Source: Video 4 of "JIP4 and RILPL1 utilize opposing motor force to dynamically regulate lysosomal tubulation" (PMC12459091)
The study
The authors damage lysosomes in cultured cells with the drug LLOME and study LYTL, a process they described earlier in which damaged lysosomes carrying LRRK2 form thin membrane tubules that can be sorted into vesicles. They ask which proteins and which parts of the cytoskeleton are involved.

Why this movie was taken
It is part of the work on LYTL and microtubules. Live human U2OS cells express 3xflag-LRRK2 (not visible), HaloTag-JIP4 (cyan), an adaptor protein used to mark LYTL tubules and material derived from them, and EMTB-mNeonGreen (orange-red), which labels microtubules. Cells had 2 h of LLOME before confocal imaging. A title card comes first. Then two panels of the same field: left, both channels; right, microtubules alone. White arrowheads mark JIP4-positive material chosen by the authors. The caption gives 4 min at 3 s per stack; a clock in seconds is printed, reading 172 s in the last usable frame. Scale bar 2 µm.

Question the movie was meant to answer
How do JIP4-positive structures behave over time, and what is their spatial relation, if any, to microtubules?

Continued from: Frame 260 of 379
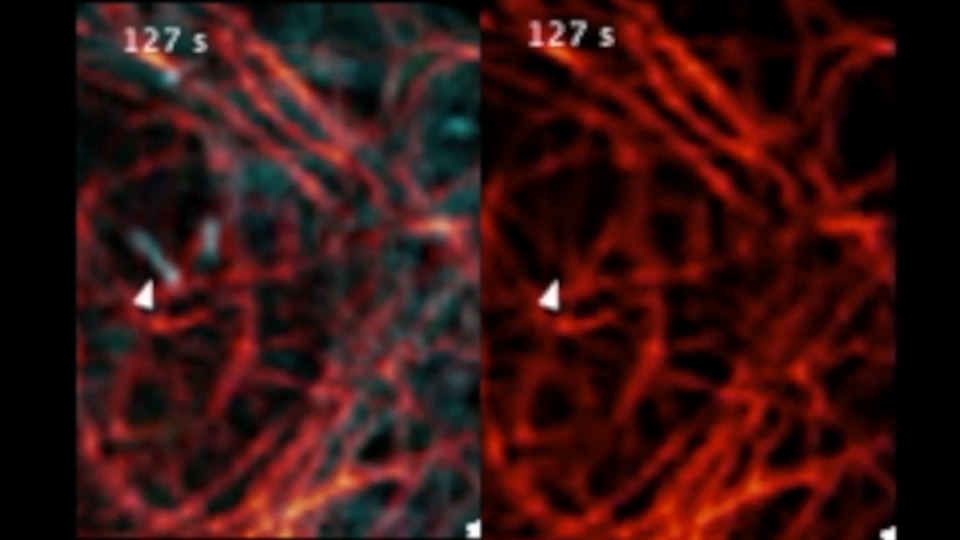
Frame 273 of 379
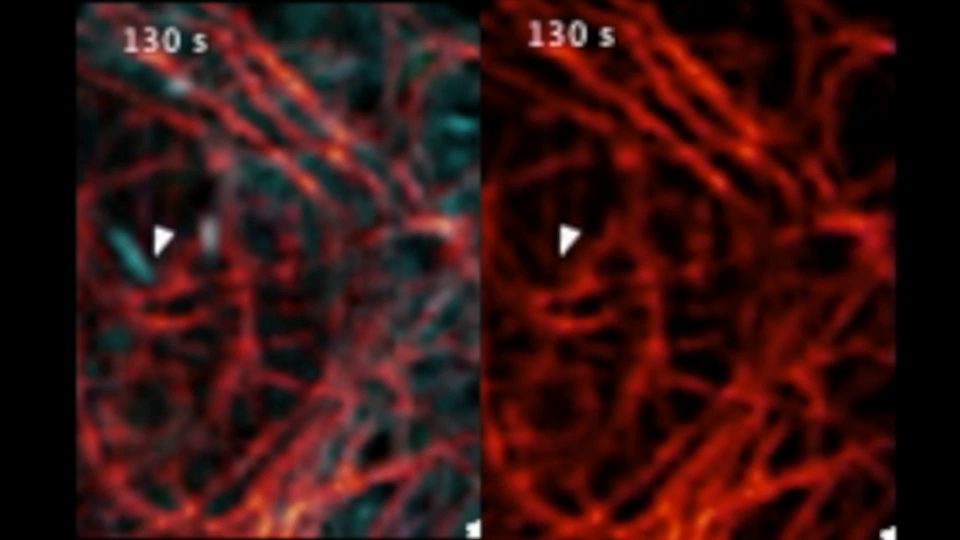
The two JIP4-positive pieces now behave independently, which strengthens the case that the tubule really divided. By 130 s the rod has moved about 0.5 µm farther from the stub, keeping its length near 1.2 µm, and the gap has widened to roughly 1 µm with no JIP4 detectable across it. The stub stays in place over the upward-turning EMTB signal with its JIP4 essentially unchanged, fitting a retained contact. A neck too thin to detect remains possible.

The rod's motion, near 0.18 µm/s, is partly sideways to its own axis, so it is not simply gliding lengthwise along a filament beneath it. Its lower end, which lay on bright EMTB signal at 127 s, now sits about 0.2 to 0.3 µm clear of the nearest distinct filament, and EMTB under the rod as a whole has fallen by about half. Release followed by drift therefore fits this step better than a grip on the oblique microtubule, although a track too dim to see, or a short link across that gap, could still guide it.

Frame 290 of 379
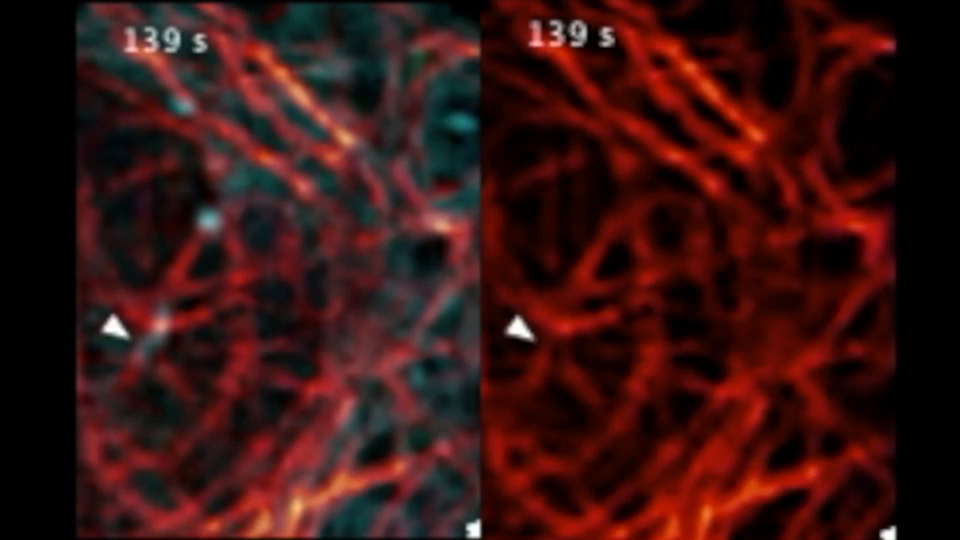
The released JIP4-positive rod is probably captured by microtubules again, making passive drift a less likely account of its whole path. Through 133 s it stays nearly in place, its lower end about 0.3 µm from the oblique filament. By 136 s it has swung upright and shifted about 1.1 µm, averaging near 0.4 µm/s, so its base overlaps a bright EMTB-marked junction. By 139 s most of it has moved about 0.5 µm farther, turned again, and aligned with a faint filament leaving that junction. Movement with reorientation at a crossing suits motors gripping one end and pulling the rod onto a new track. The 1.1 µm jump between stacks hides the path, and identity rests on similar length, about 1.2 µm.

The retained stub tilts, rights itself and rounds into a compact spot near the oblique filament's upper end, less than 0.5 µm from where it was. It probably keeps a local contact while its membrane relaxes; its renewed brightness argues against steady loss of JIP4.

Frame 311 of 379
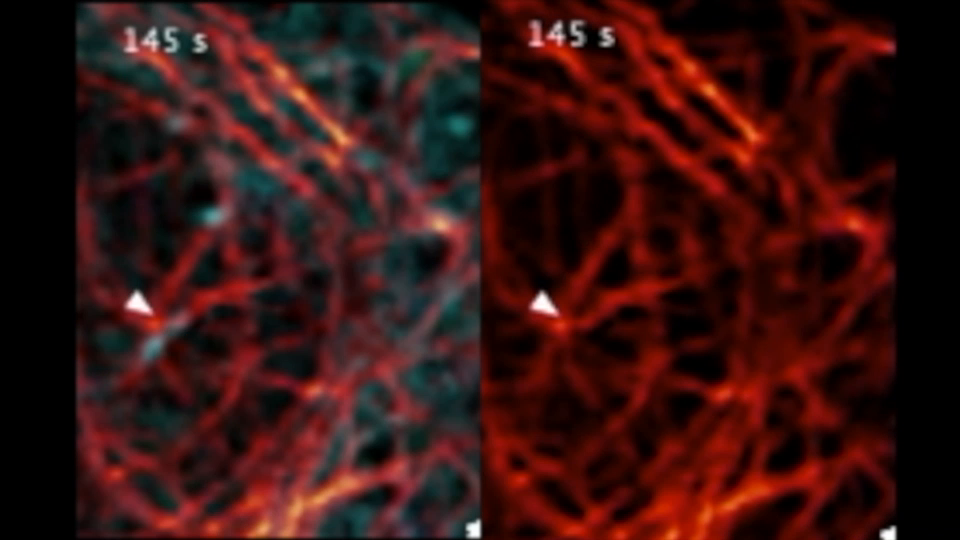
The released JIP4-positive rod pauses beside the microtubule junction and turns in place, so the run suggested at 136 to 139 s does not continue. By 142 s its upper end has swung about 0.4 µm sideways, toward a filament leaving the other side of the junction, while its lower end stays near the faint filament it had aligned with. The rod remains about 1.3 µm long, but from 142 s JIP4 is concentrated toward the lower end, with a fainter middle, whereas at 139 s it was brightest nearer the junction; membrane or adaptor has probably shifted along it. Contacts on two filaments could hold it across the crossing, although the rod lies slightly to one side of the brightest EMTB signal.

The tracks are moving too. The side filament's course at the junction becomes more oblique by 145 s, so a shifting microtubule could have turned the rod without motor stepping.

The retained stub moves less than 0.2 µm near the oblique filament's upper end, consistent with a lasting local contact.

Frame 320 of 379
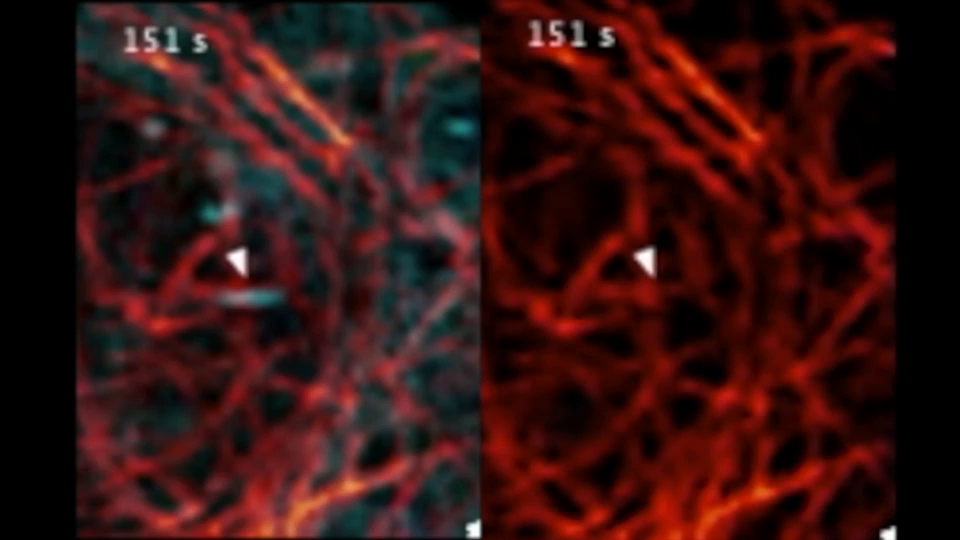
The released JIP4-positive rod breaks its pause and makes its most directed run so far, reversing past the microtubule junction onto the filament leaving its other side. It advances roughly 0.8 µm by 148 s and another 1.2 µm by 151 s, speeding up from about 0.25 to 0.4 µm/s, staying near 1.2 µm long and moving mostly along its own axis. It also flattens as the EMTB-marked side filament takes a flatter course. Motors pulling it along this track explain that best; a swinging filament alone is less likely, because the rod leaves the junction behind. The earlier pause was therefore probably a track switch in progress, with a contact on this side filament prevailing. The reversal would fit kinesin-1 and dynein competing, or one motor on differently oriented filaments.

By 151 s EMTB is distinct beneath the rod's rear half but indistinct under its leading half, so the track ahead is inferred. The stub lengthens to about 0.7 µm without leaving its site.

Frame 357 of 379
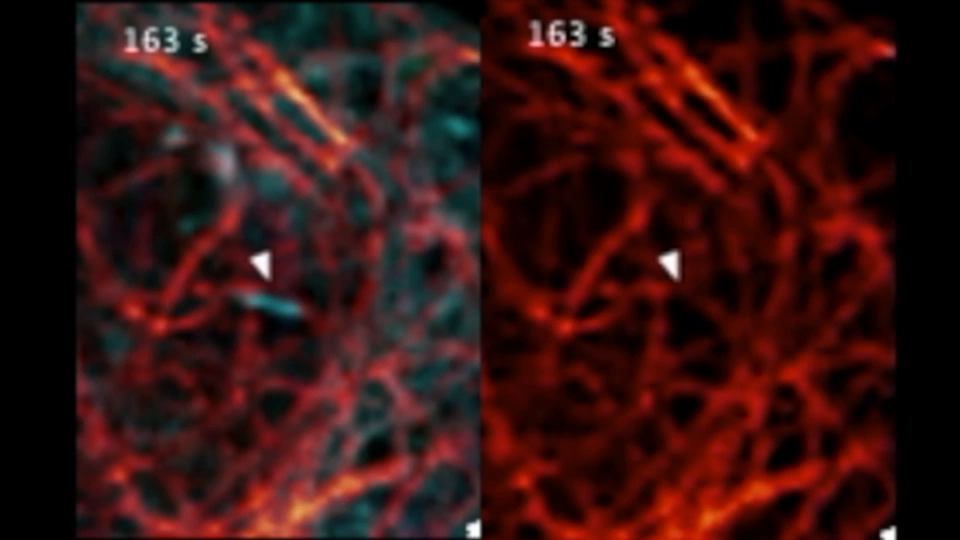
The released JIP4-positive rod nearly halts after its run. Its leading tip gains only about 0.3 µm by 157 s, then barely advances through 163 s, roughly a sixth of its earlier speed or less. Its length stays near 1.2 µm, but it tilts slightly downward. Its rear overlaps the end of the distinct EMTB-marked side filament, while most of the rod lies beyond it. Motors may have run out of track, with the rear still gripping the filament's end. From 157 to 160 s, a faint filament slopes away from near the leading tip, so the tilt could be the front engaging a new track, but the angles match only loosely.

The stub, which seemed held in place, probably leaves. It moves about 0.3 µm up the upward-running filament by 157 s. By 160 s no compact JIP4 remains at its old site, while a patch brightens 0.7 µm farther up. Transport fits, but faint JIP4 was already present there, and a weak spot persists nearby, so its identity is uncertain.

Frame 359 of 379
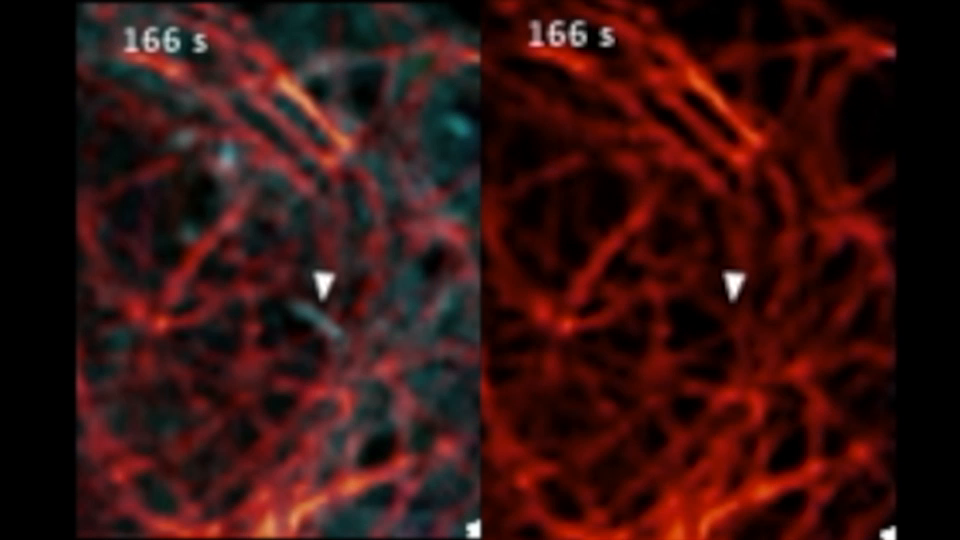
The released JIP4-positive rod ends its near-halt and runs on, most likely because its front engaged a new microtubule. Between 163 and 166 s the whole rod advances about 1 µm, averaging just over 0.3 µm/s, much like the run at 145 to 151 s. The rear comes clear of the distinct EMTB-marked side filament, so the suggested grip at that filament's end was temporary.

The rod keeps a length of about 1.1 to 1.2 µm but tilts more steeply, roughly matching the faint sloping filament seen earlier near its tip. Weak EMTB signal lies along this new course, and the tip approaches the denser filaments ahead. A pause, a tilt and then a run along the new direction fits a handover between tracks better than drift, although the dim signal leaves the track partly inferred. JIP4 looks fainter, perhaps from movement out of focus rather than loss of adaptor.

The patch that may be the former stub becomes more compact, with little net movement.

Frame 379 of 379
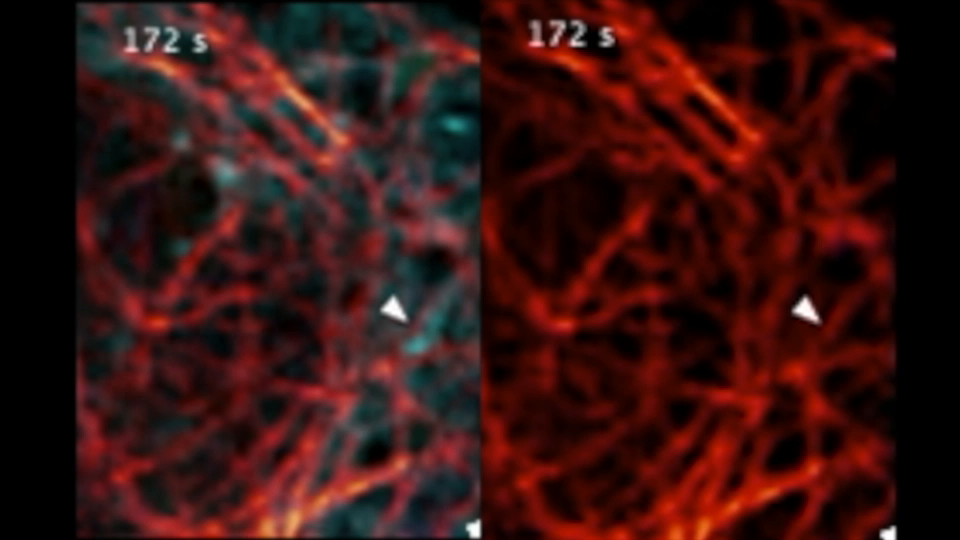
The released JIP4-positive rod makes its longest sustained run and probably ends it by turning onto another microtubule. From 166 to 169 s it advances about its own length, roughly 1.1 µm or near 0.4 µm/s, into a zone where EMTB-marked filaments converge. There it bends, its front flattening while its rear keeps the old slope. By 172 s its place is empty, and about 1 µm farther on a bright JIP4 knob of about 0.5 µm lies on an oblique filament already visible at 166 s, with fainter JIP4 extending up that filament at roughly a right angle to the rod's earlier course. Front motors probably engaged this filament and drew the flexible membrane around the corner. However, a faint JIP4 streak already lay along the same filament, so only the knob and part of the fainter stretch are clearly new. The rod may instead have compacted, or moved partly out of focus, and the 3 s gap hides the turn itself.

The possible former stub moves only about 0.2 µm.

Overall, the JIP4 structures run, pause and turn with nearby microtubules, though sometimes without a distinct track beneath them. This supports microtubule-guided transport without proving that microtubules are required, or identifying the motor or direction.

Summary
LLOME-damaged lysosomes carrying LRRK2 are known to form JIP4-positive tubules. JIP4 can bind kinesin-1 and dynein-dynactin (PMC13499124), which could connect this membrane to microtubules. This movie shows one small area of one cell, without markers for the lysosome or the motors. From 67 to 79 s a kinked JIP4 tubule lost its upper arm, passed through a three-armed shape and became a short rod on a neighbouring EMTB-marked filament. A spot left near the lost arm's end probably travelled away along another filament from 85 to 100 s. The main tubule stretched to about 1.9 µm, paused until about 103 s, then withdrew at 106 s. Short arms appeared and vanished until 121 s, while one part stayed near a bend. At 124 s the tubule had apparently divided into a stub and a rod about 1.2 µm long. The stub stayed nearby until about 154 s. The rod shifted, turned at a filament junction (136 to 145 s), reversed and ran (145 to 151 s), nearly halted until 163 s, then ran again and probably turned by 172 s. Filaments also moved throughout.

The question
The movie answers this partly. JIP4 structures bend, retract, extend, apparently divide, pause, reverse and run at roughly 0.2 to 0.4 µm/s averaged over 3 s steps. They often lie along microtubules and change direction where filaments meet. The best evidence is the transfer and stretching at 73 to 88 s and the junction turn and run at 136 to 151 s; the final turn is weaker because JIP4 already lined that filament. EMTB beneath the JIP4 pieces usually exceeded that at randomly shifted positions nearby, but modestly, and fell below it at 130 to 133 s and 160 to 163 s, when the rod was off any distinct filament or nearly halted with its front beyond one. Network density, superimposed depth and 3 s gaps limit certainty. Microtubules are not removed here, so this movie cannot show that they are needed. In the authors' nocodazole movie of another cell, a JIP4 fragment stays nearly in place for over 3 min, which points the same way.

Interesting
First, the tubule apparently divided at 121 to 124 s while its rear stayed put, and may already have shed its upper arm at 70 to 79 s after that arm thinned. Pulling against a held end might drive scission. I am fairly confident of the later separation, less of the earlier one, and unsure of the cause. Faster imaging with a membrane marker, during acute motor inhibition or loss of candidate fission proteins, would test it.

Second, three-armed shapes formed near neighbouring filaments (73 and 112 s), and short arms came and went. Motors on different filaments may compete for one membrane. The shapes are clear, but true branching is not. Super-resolution imaging, and JIP4 mutants unable to bind kinesin or dynein, could separate branching and motor pulling from folding.

Third, the released rod kept a length near 1.2 µm through pauses and a reversal at a junction (139 to 151 s). A scaffold may stabilize it, and opposing motors, or filaments of opposite polarity, may reverse it; purified dynein and a kinesin on vesicles pause and reverse without other regulators (PMC10662051). Length constancy is moderately certain, the explanation speculative. EB-comet imaging to map polarity, with tagged motors, would test the reversal; membrane-tension or scaffold perturbation would test the shape.

